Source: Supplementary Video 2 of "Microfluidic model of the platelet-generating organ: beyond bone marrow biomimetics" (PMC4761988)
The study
The authors perfuse human megakaryocytes (MKs, the precursor cells of platelets), cultured for 12-14 days from umbilical cord blood cells, through PDMS microchannels filled with an array of micropillars coated with von Willebrand factor (VWF). They study how cells held on pillars behave under flow, as a possible way of making platelets in vitro.

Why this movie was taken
To follow a single anchored MK over time. It is a greyscale time-lapse from an inverted microscope, top view, single panel; no fluorescent marker is mentioned. The large, bright, rounded objects are pillars. At the start an MK is attached downstream of the left pillar and already has an elongation. The white arrow under the clock is the mean flow direction (left to right); triangular arrows are added by the authors to point out events. The printed clock runs from 00:00 to 20:16 min (read as min:s). Scale bar 20 µm. The pillars are in different positions in the first and last frames; the paper does not say why.

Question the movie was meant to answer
What happens over time to an MK and its elongation while it is anchored to a VWF-coated pillar under continuous flow?

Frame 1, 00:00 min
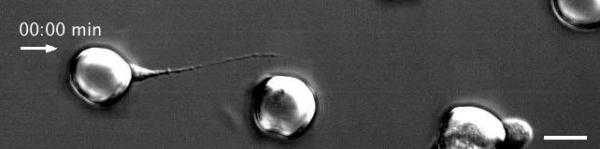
A megakaryocyte is a giant polyploid cell that turns its cytoplasm into platelets. In marrow, it pushes extensions through the sinusoid wall into flowing blood. An internal membrane reserve supplies their surface, while microtubule bundles, sliding by dynein in other studies, elongate them, and shear helps to stretch and sever them. Here VWF-coated pillars stand in for the vessel wall. The cell's GPIb-IX-V complex probably binds the VWF, a bond suited to holding cells under flow, while drag pulls on whatever hangs free. The experiment asks whether a cell held this way keeps elongating, remodels into platelet-sized swellings, or breaks.

The cell on the left pillar is already well into elongation. It is anchored on the downstream side, where a short cone of cytoplasm narrows into a single thread reaching roughly 65–70 µm downstream, more than twice the pillar's width. The thread's near-straight course, close to the flow direction, suggests that it is under tension from drag. It carries only slight thickenings, with no large swellings yet. Little rounded cell body is visible, so much of the cytoplasm may already have entered the extension, or the pillar's bright optics may hide it. A rounded cell behind the lower right pillar shows no comparable thread, so attachment alone has not produced one there so far.

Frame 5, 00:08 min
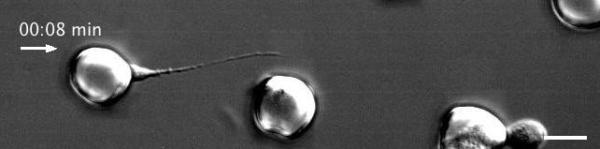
The rounded megakaryocyte behind the lower right pillar is yielding to the flow. In 8 s its downstream edge advances about 7 µm at a fairly even pace, while its upstream side narrows to a small contact with the pillar. More of the cell is now exposed. It may be sliding or rolling around the VWF surface, with GPIb–VWF bonds breaking at the rear faster than new ones form, or its body may be stretching away from a fixed patch. The pillar hides part of the cell, so the frames cannot separate these. My earlier use of this cell as a case of simple attachment now looks too firm.

The elongated cell on the left pillar holds its anchor and its cone, so its adhesion resists the same flow direction. The thread's tip reaches perhaps 1–2 µm farther downstream, too little at this faint end to be sure of growth. No swelling or break has appeared.

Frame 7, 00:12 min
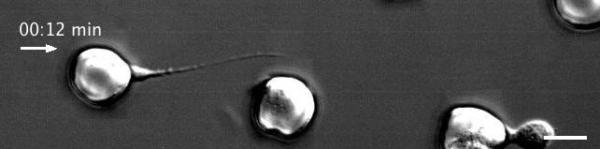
The megakaryocyte behind the lower right pillar is now being drawn out from a site that holds. In 4 s its rounded body moves another 3–4 µm downstream, close to its earlier pace, while its rear stays joined to the pillar by a neck of cytoplasm several µm long. This favours stretching from a retained adhesion over the rolling or sliding I left open. Drag on the exposed body probably loads the remaining GPIb–VWF bonds, and cortex and membrane flow into the neck, perhaps drawing on the internal membrane reserve. So fast a change looks more like passive deformation than microtubule-driven elongation, though the frames show no cytoskeleton. The bulk of this cell sits at the free end, unlike the left cell's thread.

The left cell keeps its anchor and its thread, without a clear gain in length. Its thread looks thinner and smoother, but a focus shift could explain that, so I would not infer thinning or loss of its slight thickenings.

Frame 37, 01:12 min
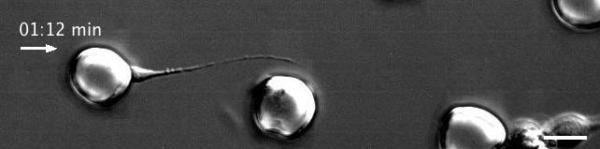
The megakaryocyte material behind the lower right pillar is being pulled into a chain of swellings. The lead body moves downstream at a steady 0.9 µm/s or so, and a second emerges behind it by 00:24, joined by a narrow neck. By 00:52 the lead body is out of view and the second trails a tapered, apparently free end, so the neck probably broke. A third mass has emerged at the pillar. These bodies, roughly 15 µm across, are far larger than platelets. My view that this cell's bulk sat at its free end was wrong: either one large cell is necking repeatedly, or several adherent cells are following one another.

The left cell's thread has now clearly lengthened, gradually, by about 6 µm in a minute, with its anchor intact. That is several times faster than proplatelets in static culture, so drag probably assists microtubule sliding or membrane release. Its tip curves around the middle pillar, probably along the diverted flow.

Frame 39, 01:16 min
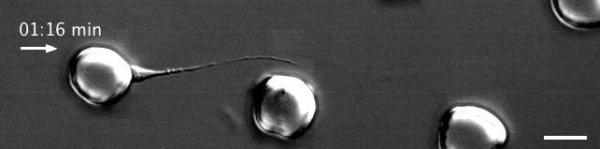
The megakaryocyte material behind the lower right pillar has lost its hold. The chain of swellings spanned about 45 µm from the pillar to the field's edge, and all of it is gone 4 s later. Leaving downstream would require at least 10 µm/s, over tenfold faster than the earlier 0.9 µm/s creep, so this looks like release into the stream rather than further stretching. Probably the last GPIb–VWF bonds failed in a cascade, each rupture adding load to those left. The pillar's visible downstream edge carries no stump, which favours adhesive failure over a snapped neck, although the crop hides part of the pillar. The site I described as holding was therefore only a temporary anchor.

The left cell keeps its cone, anchor and thread, with no measurable lengthening in 4 s. Its slender thread probably catches less drag than those bulky bodies, so its adhesion survives while it elongates slowly.

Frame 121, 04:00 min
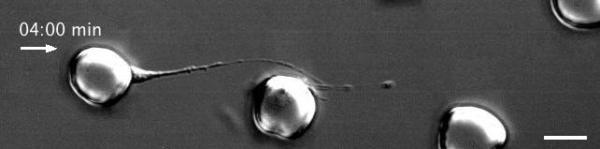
The left megakaryocyte keeps elongating from its intact anchor. Its thread gains roughly 15 µm in under three minutes, close to the earlier 0.1 µm/s, and bends around the middle pillar's shoulder. Small thickenings near its base seem to shift downstream too, which would fit cytoplasm and membrane feeding in from the cone.

A platelet-scale swelling, roughly 5–6 µm long, emerges at the middle pillar's downstream edge by 02:40 and moves about 30 µm by 04:00, speeding up from about 0.2 to 0.5 µm/s. That is far too slow for free drift, so a tether probably holds it, mostly too thin or out of focus to see. A smaller swelling follows, with fine strands behind it.

Their parent is uncertain. The first swelling appears at the pillar below and ahead of the thread's visible tip, and one strand meets the pillar separately, so another adherent cell or fragment may contribute. Equally, the tip I measured may only be where the thread left focus.

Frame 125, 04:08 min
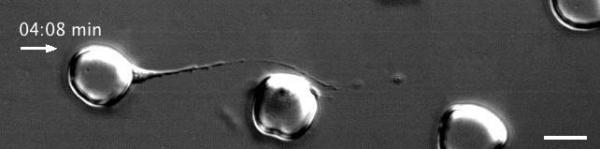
The swellings downstream of the middle pillar are being carried as one tethered string. Over 8 s the lead swelling and the smaller one behind it each advance about 5 µm, at roughly 0.6 µm/s, while their spacing stays near 19 µm. A fine strand joining them is briefly resolved at 04:04, which supports the tether I had only inferred. Because the gap barely changes, new length is probably paid out behind the second swelling, by membrane release or microtubule sliding, rather than by stretching between the two. The string also swings sideways by 2–3 µm, as a flexible filament in flow would.

The left megakaryocyte keeps its anchor and cone, and its own thread can now be followed past the pillar's shoulder to a tip near the second swelling. The two structures lie at different heights: at 04:04, when the focus changes, the string is sharp right back to the middle pillar's edge while the left thread blurs, and at 04:08 this reverses. The string therefore seems to start at the pillar, which favours another adherent cell or fragment as its parent over the left cell. The left thread could still dip to join it out of focus, so this is not settled.

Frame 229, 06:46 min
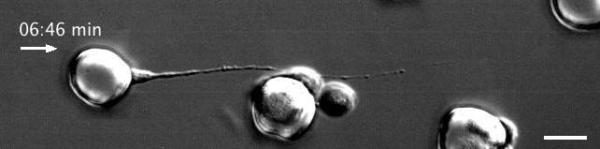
The middle pillar loses one tethered string, then captures new megakaryocyte-sized cells. Between 04:24 and 04:28 both swellings and a short thick body that had emerged at the pillar's edge vanish together, while the left cell's thread beside them stays sharp and in place. Release of a separate strand is therefore likelier than focus loss, and the left cell is probably not its parent. The left megakaryocyte's own thread can now be traced around the shoulder to a tip beyond the pillar, so this cell is the likely source of the strand there.

By 05:20 two large rounded bodies sit on the pillar's upstream side and shoulder, probably held through GPIb–VWF bonds. One flattens along the shoulder as the upstream mass dwindles. A bulge appears on the downstream face at about 06:04, and by 06:44 a body about 17 µm across hangs clear on slender contacts; it may be a second cell or a lobe of one cell. Another cell appears behind the lower right pillar by 06:44.

These arrivals hide the shoulder, but the left cell's thread predates them. Its main bead moves downstream at about 0.24 µm/s from 05:20, which fits steady feeding. A fainter bead and strand extend roughly 25 µm ahead of it, above the authors' arrow at 06:44, so the true tip lies beyond the sharp end bead.

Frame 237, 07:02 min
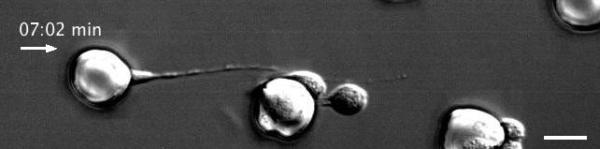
The left megakaryocyte's elongation sheds its distal end. The faint bead and strand that ran about 25 µm beyond its sharp end bead are present at 06:46 and gone by 06:50, just after the authors' arrow pointed there. The end bead stays sharp and does not recoil along the shaft but swings sideways by about 2 µm, as a filament relieved of some drag would, so rupture is likelier than focus loss. The piece lost is probably a small proplatelet fragment. The cell keeps its anchor, and a thickening on its proximal thread moves downstream at about 0.15 µm/s, so feeding continues. The end bead then advances only about 1 µm; its strand fades at 07:02, when the focus shifts.

The megakaryocyte-sized body behind the middle pillar is being drawn onto a neck. Its leading edge advances about 5 µm in 16 s, near 0.35 µm/s, while its contact lengthens from about 1 µm to roughly 7 µm and its rear becomes conical. Drag is probably pulling membrane and cortex from the body against retained GPIb–VWF bonds. By 07:02 the link looks double: two tethers, or two edges of one neck. The shoulder cell creeps only 1–2 µm, so its broad contact resists better. The cell behind the lower right pillar bulges about 3 µm farther downstream.

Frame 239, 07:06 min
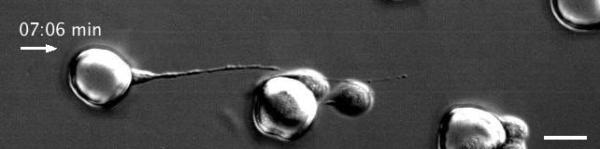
The system holds its configuration over these 4 s, and most of the apparent change comes from a focus shift. The body behind the middle pillar, the shoulder cell and the cell behind the lower right pillar all seem to reach 2–3 µm farther downstream, but the pillar outlines change too, so I would not read this as a burst of stretching. The hanging body stays tethered, so its adhesions still bear the drag. Its link now looks like a single tapering neck, which weakens the case for two tethers without excluding it.

The left megakaryocyte keeps its anchor and thread, whose fine irregularities are sharper. The strand beyond the middle pillar is clearer again, with its end bead essentially in place, so its fading at 07:02 was focus, not thinning. Nothing reappears ahead of that bead even though focus has returned, which confirms that the distal piece was really lost. A platelet-sized or smaller bead on a fine shaft fits proplatelet organisation.

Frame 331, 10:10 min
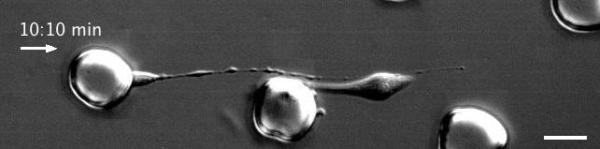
The flow is stripping the bulky megakaryocytes from the pillars while the left cell's slender elongation survives and grows. The body behind the middle pillar runs out at about 0.6 µm/s on several fine tethers, so the single neck I favoured was wrong; it is gone by 07:38, leaving small fragments trailing downstream of the mass behind. That mass draws into two lobes by about 09:10; the leading lobe leaves by 09:26, and one spindle-shaped body remains. Drag then pulls the spindle onto a smooth neck nearly 20 µm long, probably feeding membrane and cortex from the body. A knob a few µm long is visible on the pillar's downstream edge from about 08:26, as the mass draws back. The cell behind the lower right pillar creeps clear of its pillar by about 09:18, still slowly enough to imply a tether, and is gone between 09:38 and 09:42.

With the shoulder cleared, the left megakaryocyte's thread can again be followed past the pillar, which confirms this cell as the likely parent of the distal strand. The tip advances about 28 µm, unevenly, extending the elongation to roughly 155 µm. Distinct beads now lie along it, consistent with cytoplasm gathering into proplatelet-like swellings. No break in it is visible in this interval.

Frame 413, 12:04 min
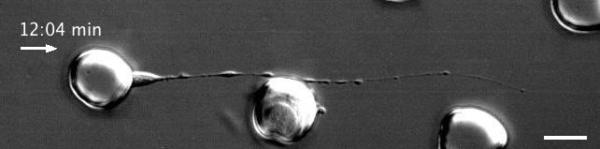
The flow removes the last bulky megakaryocyte, and the left cell's elongation outlasts it but loses its tip bead. The spindle and its neck vanish between 10:18 and 10:22 without a visible stump on the pillar, so release by adhesive failure is likelier than a snapped neck. The thread survives, so that cell was not supporting it.

The left megakaryocyte's tip first advances about 7 µm. Its terminal bead, marked by the authors' arrow at 10:24, then disappears between 10:32 and 10:36, shortening the thread by about 5 µm. The shaft behind it stays equally sharp and ends bare, so release of a platelet-sized or smaller piece is likely, though the tip could also have bent out of focus. Growth resumes, a small bead sits at the tip again by 11:20, and the elongation reaches roughly 185 µm by 12:04. Beads can be followed along the whole thread, moving at about 0.12 µm/s near the cone, 0.15 before the middle pillar and 0.2 beyond it, with the new tip near 0.3. The cone probably feeds in about half of the new length, while stretching or microtubule sliding along the shaft adds the rest. The free end arcs past the lower right pillar, probably following streamlines.

From 12:00 a rounded, megakaryocyte-sized outline overlies the middle pillar, probably a newly arrived cell.

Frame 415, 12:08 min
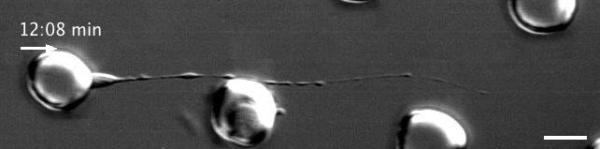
The megakaryocyte system is essentially unchanged over these 4 s. All the pillars and the cell shift together by about 20 µm, so the field of view was moved, and the flow did not displace anything. This recentring probably explains why the pillars sit differently in the first and last frames.

Measured against the pillars, the left megakaryocyte keeps its cone, anchor and unbroken beaded thread. Its distal beads and tip gain perhaps 1–2 µm, close to the measurement limit but compatible with the earlier 0.2–0.3 µm/s. The beads near the cone barely move, and bead spacing is preserved, so nothing suggests sudden stretching.

The rounded outline stays with the middle pillar, which favours a retained cell over one drifting past, though its poorer focus leaves its identity uncertain. A knob 3–4 µm long persists on that pillar's downstream edge. It has been there since about 08:26, while the spindle was still attached and well before this outline arrived, so it is neither the spindle's stump nor an edge of the new cell; it is probably a small adherent fragment left by an earlier one.

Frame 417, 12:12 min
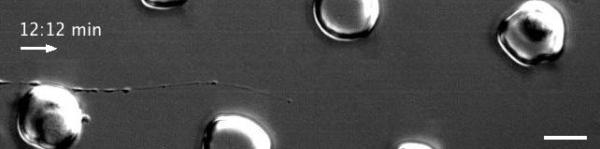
The left megakaryocyte's elongation is essentially unchanged over these 4 s. The field has been moved about 90 µm downstream, which puts the anchor, cone and proximal thread out of view. Measured against the pillars, the distal beads and free tip stay within about 1 µm of their earlier places, and bead spacing holds. Because a freed filament would be swept downstream, this stability means the thread is still held upstream, probably at the same VWF anchor, though that can now only be inferred. A faint line hugs the middle pillar's shoulder between the beads on either side, which adds support for one continuous shaft.

The rounded outline and the downstream knob stay with the middle pillar, so both are probably adherent material. Farther downstream, a newly visible pillar has an irregular outline and dark centre; it could carry a captured cell or simply be misshapen, and nothing here separates the two. This larger move, more than the 20 µm one, probably explains the different pillar positions at the end.

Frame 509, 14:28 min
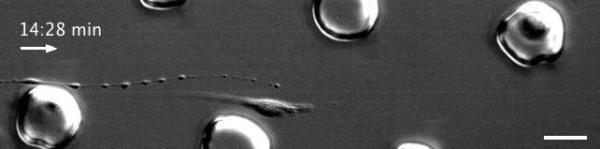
The left megakaryocyte's elongation sheds a long distal piece and then keeps growing. Between 12:24 and 12:28 the terminal 35–37 µm disappears just beyond a bead, where the authors' arrow pointed. That bead remains sharply focused as the new free end and swings sideways by about 4 µm without recoiling along the shaft, so rupture is likelier than focus loss. Because accumulated drag should pull hardest toward the anchor, this distal break suggests a locally weak shaft, perhaps with few microtubules. The released piece is probably a proplatelet fragment.

The remaining thread regains about 27 µm. Its rounder, clearer beads move at roughly 0.16 µm/s near the middle pillar and 0.24 at the tip, so feeding continues as the shaft stretches.

The outline on the middle pillar was indeed an adherent cell: it bulges downstream past the knob and is gone by 12:40, leaving at most a small nub. A spindle-shaped body appears just downstream of the bare pillar at 12:52, so it is probably another cell, newly caught. It travels at about 0.6–1 µm/s trailing a tail roughly 30 µm long, probably a tether. It overlaps the thread in passing without visibly breaking it.

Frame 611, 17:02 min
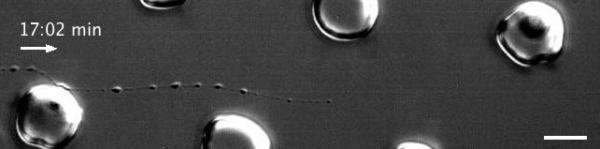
The left megakaryocyte's elongation sheds its end again, now after visible local stretching. Its tip advances about 43 µm by 17:00 at roughly 0.3 µm/s on average, while the last gap between beads widens from roughly 11 to 18 µm and its shaft becomes too faint to follow. By 17:02 the terminal 18 µm or so is gone, and the bead marked by the authors' arrow remains as the new free end. Drag on the terminal bead probably thinned a microtubule-poor link until it failed, leaving a proplatelet-like fragment. As at 12:28, rupture is just beyond a bead.

The remaining thread still ends about 24 µm farther downstream. Beads just past the middle pillar slow from about 0.2 to 0.07 µm/s after 15:36, so stretching increasingly supplies length; the steady feeding I described has weakened. The thread now bends over the shoulder, where contact may add friction, though upstream beads are slow too.

The spindle-shaped cell accelerates to about 3 µm/s and leaves by 15:08, sparing the thread.

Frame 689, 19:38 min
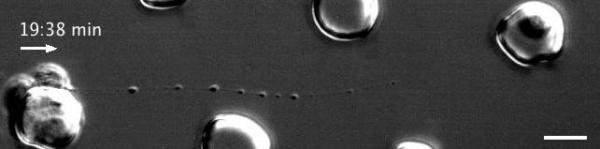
The left megakaryocyte's elongation extends another 30 µm or so without shedding, and its swellings keep remodelling. The tip advances at about 0.14 µm/s until 18:18, then near 0.25. Bead speeds rise from roughly 0.05 µm/s just past the middle pillar to 0.15–0.19 distally and most gaps widen, so shaft stretching, perhaps with microtubule sliding, supplies most of the new length. One bead becomes a doublet around 18:18, and a small daughter moves about 7 µm ahead of it, so swellings can divide as cytoplasm redistributes along the shaft.

Upstream beads approach the shoulder at 0.08–0.12 µm/s, faster than the first bead leaves, and the thread bends more steeply into a persistent contact. This strengthens my friction idea: the shoulder, perhaps through GPIb–VWF bonds, probably now carries part of the drag.

Between 19:14 and 19:38 the middle pillar captures large rounded masses, probably megakaryocytes. They hide the upstream thread, while the downstream shaft and its beads stay in place, still held.

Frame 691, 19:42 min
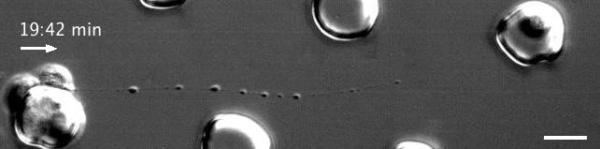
The newly captured masses, probably megakaryocytes, start to yield to the flow but stay attached to the middle pillar. In 4 s both lobes over the pillar's shoulder shift about 1.5-2 µm downstream, and the mass on its downstream face bulges by a similar amount while the pillar itself stays put. This rate, near 0.4-0.5 µm/s, resembles the creep of earlier bulky cells. Drag is probably deforming them against GPIb–VWF bonds, though 4 s cannot separate stretching from sliding.

The left megakaryocyte's elongation does not break or swing aside. Its first bead beyond the shoulder moves about 0.3 µm or less, the middle beads about 0.5-1 µm, and the tip nearly 2 µm. The smallest shifts are within error, but the downstream gradient again fits a stretching shaft held upstream. The thread emerges beside the shoulder lobe's tapered edge, so that cell may now press on it or share its load; the frames show overlap, not attachment.

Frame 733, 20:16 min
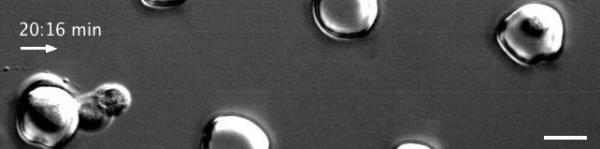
The left megakaryocyte's elongation sheds almost everything downstream of the middle pillar. Until 20:04 the shaft stretches: its first bead past the pillar moves at about 0.11 µm/s, its tip near 0.4. By 20:08 a string of at least 130 µm, with about ten swellings, has gone, making this by far the largest proplatelet-like fragment released. Upstream beads remain sharp, shift 1–2 µm downstream and then creep at about 0.1 µm/s, with no recoil toward the anchor, so a break near the shoulder, where the authors' arrow pointed, is likelier than anchor failure. A small knob with a short tail there may be the new free end.

Tension should peak where the shoulder holds the shaft. The captured cell lying over that point moves at about 0.4 µm/s until 20:04, then jumps at least 10 µm in the same 4 s in which the string is lost, and afterwards continues at about 0.8 µm/s. The coincidence suggests that its slip sheared or pinched the shaft, or that both gave way together; the frames do not show which came first. My suggestion that this cell might share the load now looks less likely. It hangs downstream with its neighbour on a neck, while the upstream mass spreads along the shoulder.

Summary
VWF-coated pillars hold megakaryocytes, probably through GPIb, which mediates their adhesion to VWF under high shear in other work (PMC3667798), while drag remodels the exposed cytoplasm. The left megakaryocyte begins with a thread of about 65–70 µm and extends to roughly 155 µm by 10:10 and 185 µm by 12:04. Beads become distinct along it and travel downstream, fastest toward the tip, so the cone feeds material in while the shaft also lengthens. Stretching by drag is probable; dynein-driven microtubule sliding, known from proplatelets elsewhere (PMC6194603), is untested here.

The elongation is shortened five times, each at one of the authors' arrows: a faint distal piece of about 25 µm at 06:46–06:50, the terminal bead at 10:32–10:36, about 35 µm at 12:24–12:28, about 18 µm by 17:02, and at least 130 µm at 20:04–20:08. It regrows after the first four. After 15:36 the beads just past the middle pillar slow, so stretching supplies more of the length. A separate string of swellings on the middle pillar, probably not from this cell, leaves at 04:24–04:28.

Bulky cells behave differently: they creep, form necks or tethers and usually leave within minutes, as at 01:16, 07:38, 10:22 and 12:40. Others are captured at 05:20, 12:00 and 19:30. The field moved at 12:08 and 12:12, which explains the changed pillar positions.

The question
An anchored megakaryocyte's elongation lengthens for minutes, becomes beaded and repeatedly releases pieces from its free end while the remainder stays held. The movie answers this clearly for growth (00:00, 04:00, 10:10, 12:04), beading (10:10, 14:28) and three large losses (12:28, 17:02, 20:08), with regrowth at 14:28 and 19:38. The losses at 06:50 and 10:36 are small or faint; focus was steady, but they rest on weaker signal.

It answers only partly for the anchor, which is visible only until 12:08; later attachment is inferred from the held thread. The thread can be traced past the middle pillar from 04:28, although captured cells hide it at times. No frame shows a rupture itself: each falls between frames 2–4 s apart. In a high-speed movie from the same study, a released string clears the field within milliseconds while the retained end swings sideways, as the ends here do at 06:50 and 12:28. One cell cannot show how typical this is, and nothing shows that the fragments become functional platelets.

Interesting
First, three of the five breaks (06:50, 12:28, 17:02) leave a bead as the new end, whereas the loss at 10:36 leaves a bare shaft. Internodes may lack microtubules locally, which would set fragment size. I am fairly sure of the later two positions and unsure of the cause. Live tubulin imaging with faster frames, or mild microtubule depolymerisation, would test it.

Second, the middle pillar may become a second hold. The bent thread contacts its shoulder, a swelling stays lodged there for minutes, beads slow beyond it, and the largest piece is lost in the same 4 s in which a captured cell jumps at least 10 µm over that point. Friction, GPIb–VWF bonding or pinching could each contribute; my confidence is moderate for contact, low for mechanism. GPIb blockade after anchoring, uncoated secondary pillars and breaks compared with and without passing cells would separate them.

Third, a bead becomes a doublet around 18:18 and a small daughter moves ahead. Swellings may subdivide toward platelet size before release. This is one event, and two overlapping beads could mimic it. Membrane and tubulin labels with organelle tracking would show whether contents are partitioned.

